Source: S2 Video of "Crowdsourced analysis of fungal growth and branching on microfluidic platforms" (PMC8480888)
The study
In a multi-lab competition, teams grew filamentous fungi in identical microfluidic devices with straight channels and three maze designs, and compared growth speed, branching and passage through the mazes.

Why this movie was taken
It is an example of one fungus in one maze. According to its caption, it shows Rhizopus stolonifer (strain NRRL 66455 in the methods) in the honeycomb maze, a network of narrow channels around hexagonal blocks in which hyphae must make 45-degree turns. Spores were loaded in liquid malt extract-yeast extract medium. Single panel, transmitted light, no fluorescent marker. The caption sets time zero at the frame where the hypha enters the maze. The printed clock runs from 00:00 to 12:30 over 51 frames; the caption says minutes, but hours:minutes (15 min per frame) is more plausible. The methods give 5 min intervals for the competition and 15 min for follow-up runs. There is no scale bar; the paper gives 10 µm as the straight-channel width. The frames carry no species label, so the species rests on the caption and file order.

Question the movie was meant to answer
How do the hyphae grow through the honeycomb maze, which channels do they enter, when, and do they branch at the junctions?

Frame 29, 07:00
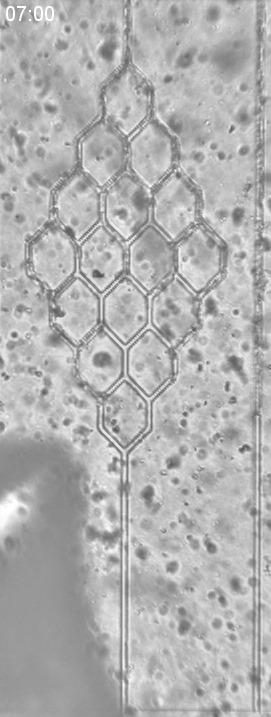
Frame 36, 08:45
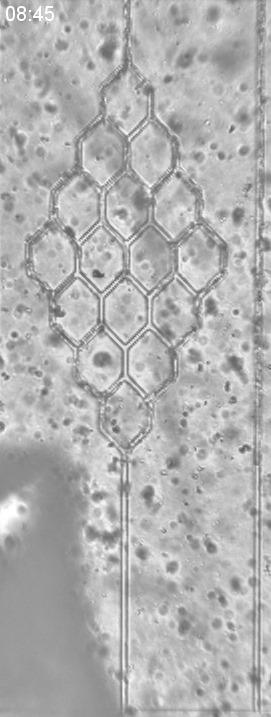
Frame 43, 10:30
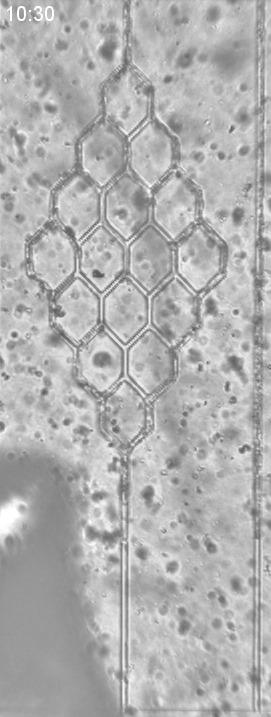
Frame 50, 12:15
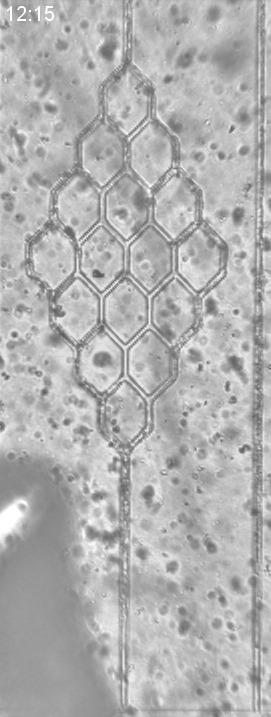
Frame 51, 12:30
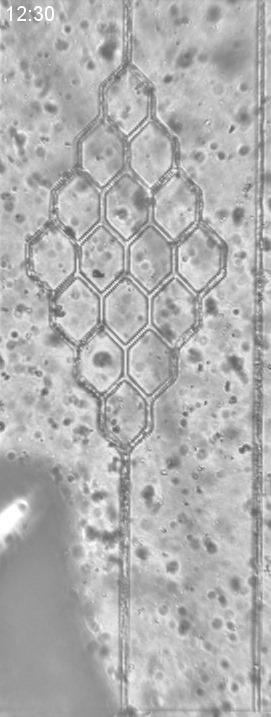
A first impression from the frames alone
The right tip stops at a distance in a stretch of channel that may be sealed at both ends. Seen: the left hypha reaches the lower apex and pushes a short bulge into the right arm. The right tip stops about a quarter of the way along that arm, and the stretch between stays clear to the end. Inference beyond the notes: if both hyphae plug the channel, the medium between them is trapped and could hold both tips back hydraulically, or run out of nutrients or oxygen. Avoidance through a secreted signal and competition for supply remain alternatives.

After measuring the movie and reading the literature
Late hyphal tip stops short of its rival
In one honeycomb maze a fungal branch stopped for good about 20 µm short of a sister branch that had just taken the exit; most other stopped branches there also halted near another hypha but not in a closed stretch of channel, so trapped liquid is not needed to explain the stop.

The tests that would settle why this tip stopped, a tracer dye or killing the left tip before the meeting, cannot be run on a finished movie. What follows is one event seen clearly and a cause inferred.

Two arms of one Rhizopus mycelium race down opposite sides of the honeycomb. The left reaches the bottom junction in frame 35 and leaves by the exit. The right, growing about 10 px per frame, slows to 5, then 1, then stops for the last 14 frames. About 10 px of clear channel, roughly 20 µm, separate it from a bulge of the left hypha. The stage is still. The first reader saw correctly, except that the tip is a third of the way in, not a quarter.

Trapped medium explains this poorly. With the apex already occupied, the gap still shrank from 21.5 to 10 px. Leakage or water loss could permit that, so it is not a disproof. The count is stronger. Of eight tips judged to have stopped a third or more along a channel, only two, this one and one near the top, face another hypha in the same channel. Four face another tip across a junction whose third channel was still essentially empty. Two face no other hypha within about 30 px. So six of eight needed no two-ended pocket. These places are open locally; the inner network may be ringed by hyphae further out.

The same count points to avoidance, since six of eight stopped near another hypha. It is not a rule: separations run from about 6 to 14 px, two stopped alone, and one other hypha grew to within 1-4 px of an occupied junction. Abandonment of the losing branch fits the timing and the later loss of contrast, from 37 to about 20 units, which looks like cytoplasm leaving (inference). In the boomerang movie, growth inside the chamber falls fourfold in one step as the leader exits, though one wall tip crept on for several frames. Against it, most of the eight stopped before any exit, and in the Trametes honeycomb the second arm kept growing after its leader left. The square-maze movie decides nothing.

The paper does not report this. Its tracing of what appears to be this run ends at 375 min, and its other plots score leading hyphae and escape times. The nearest published case is Pycnoporus, where one of two hyphae meeting head-on retreats and siblings dry up once one succeeds. What is left as new is the species and a measured gap, in one maze. It is an ordinary behaviour in another fungus.

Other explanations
Hydraulic trapping between two plugs: about 7%. For: both ends of the gap are hyphae and both stop together; edge 6 fits too. Against: with the apex occupied at frame 35 the gap still shrank from 21.5 to 10 px, and 6 of 8 arrests lack such a pocket. Not excluded: frame 35 may not have been a seal, and slow leakage or water loss into PDMS could let the gap shrink. 'Open' here means locally open, since the inner network may be ringed by hyphae.
Local oxygen or nutrient depletion: about 15% as a separate cause; it may also be the cue for avoidance, which is unproven. Against a sealed-pocket version: PDMS passes oxygen (established knowledge), and 6 of 8 stop outside such a pocket.
Artefact: under 3% (drift, thresholds and positive control above).

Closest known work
PMC12109565 (opened), nearest: Pycnoporus cinnabarinus in microchannels shows 'head-on negative autotropism', one of two meeting hyphae retreating and moving its cytoplasm back, and siblings that 'dry up' once one finds the way. Same: confined head-on meeting, one loser, apparent emptying. Differs: a basidiomycete, no standing gap measured in the passages read. Left as new: Rhizopus, and a gap measured over time.
PMC10964749 (opened): arbuscular mycorrhizal hyphae arrest and then retract cytoplasm, in obstacles and open space; approaching tips there can fuse.
PMC2728830 (opened): review; hyphae avoid each other, oxygen or staling products proposed, unproven.
PMC8163874 (opened): lateral branches taking over and 'dead-end hyphae'; no head-on stop in the passages read.
PMC7138781 (search opening only): R. stolonifer 500 µm tips sustain their own growth, mildly against immediate starvation.

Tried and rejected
Fixed-volume trapped pocket: not required, the gap halves after the apex is occupied. Stop only when both ends close: fails in 6 of 8. Fixed stand-off distance (my first reading): dropped, separations vary from about 6 to 14 px and one near-contact was found. Exit as sole trigger: dropped, most tips stopped before it. S4 as a test: upper-maze growth falls from 586 new px at frame 24 to 83 at frame 27, but the front was leaving the measured area, so it decides nothing. Exit-tip tracking sticks near 156-158 px after frame 38 because of debris; the kymograph was used. S1 frame 24 is image-shifted and ignored. A literature search for trapped medium stopping hyphae found nothing relevant.

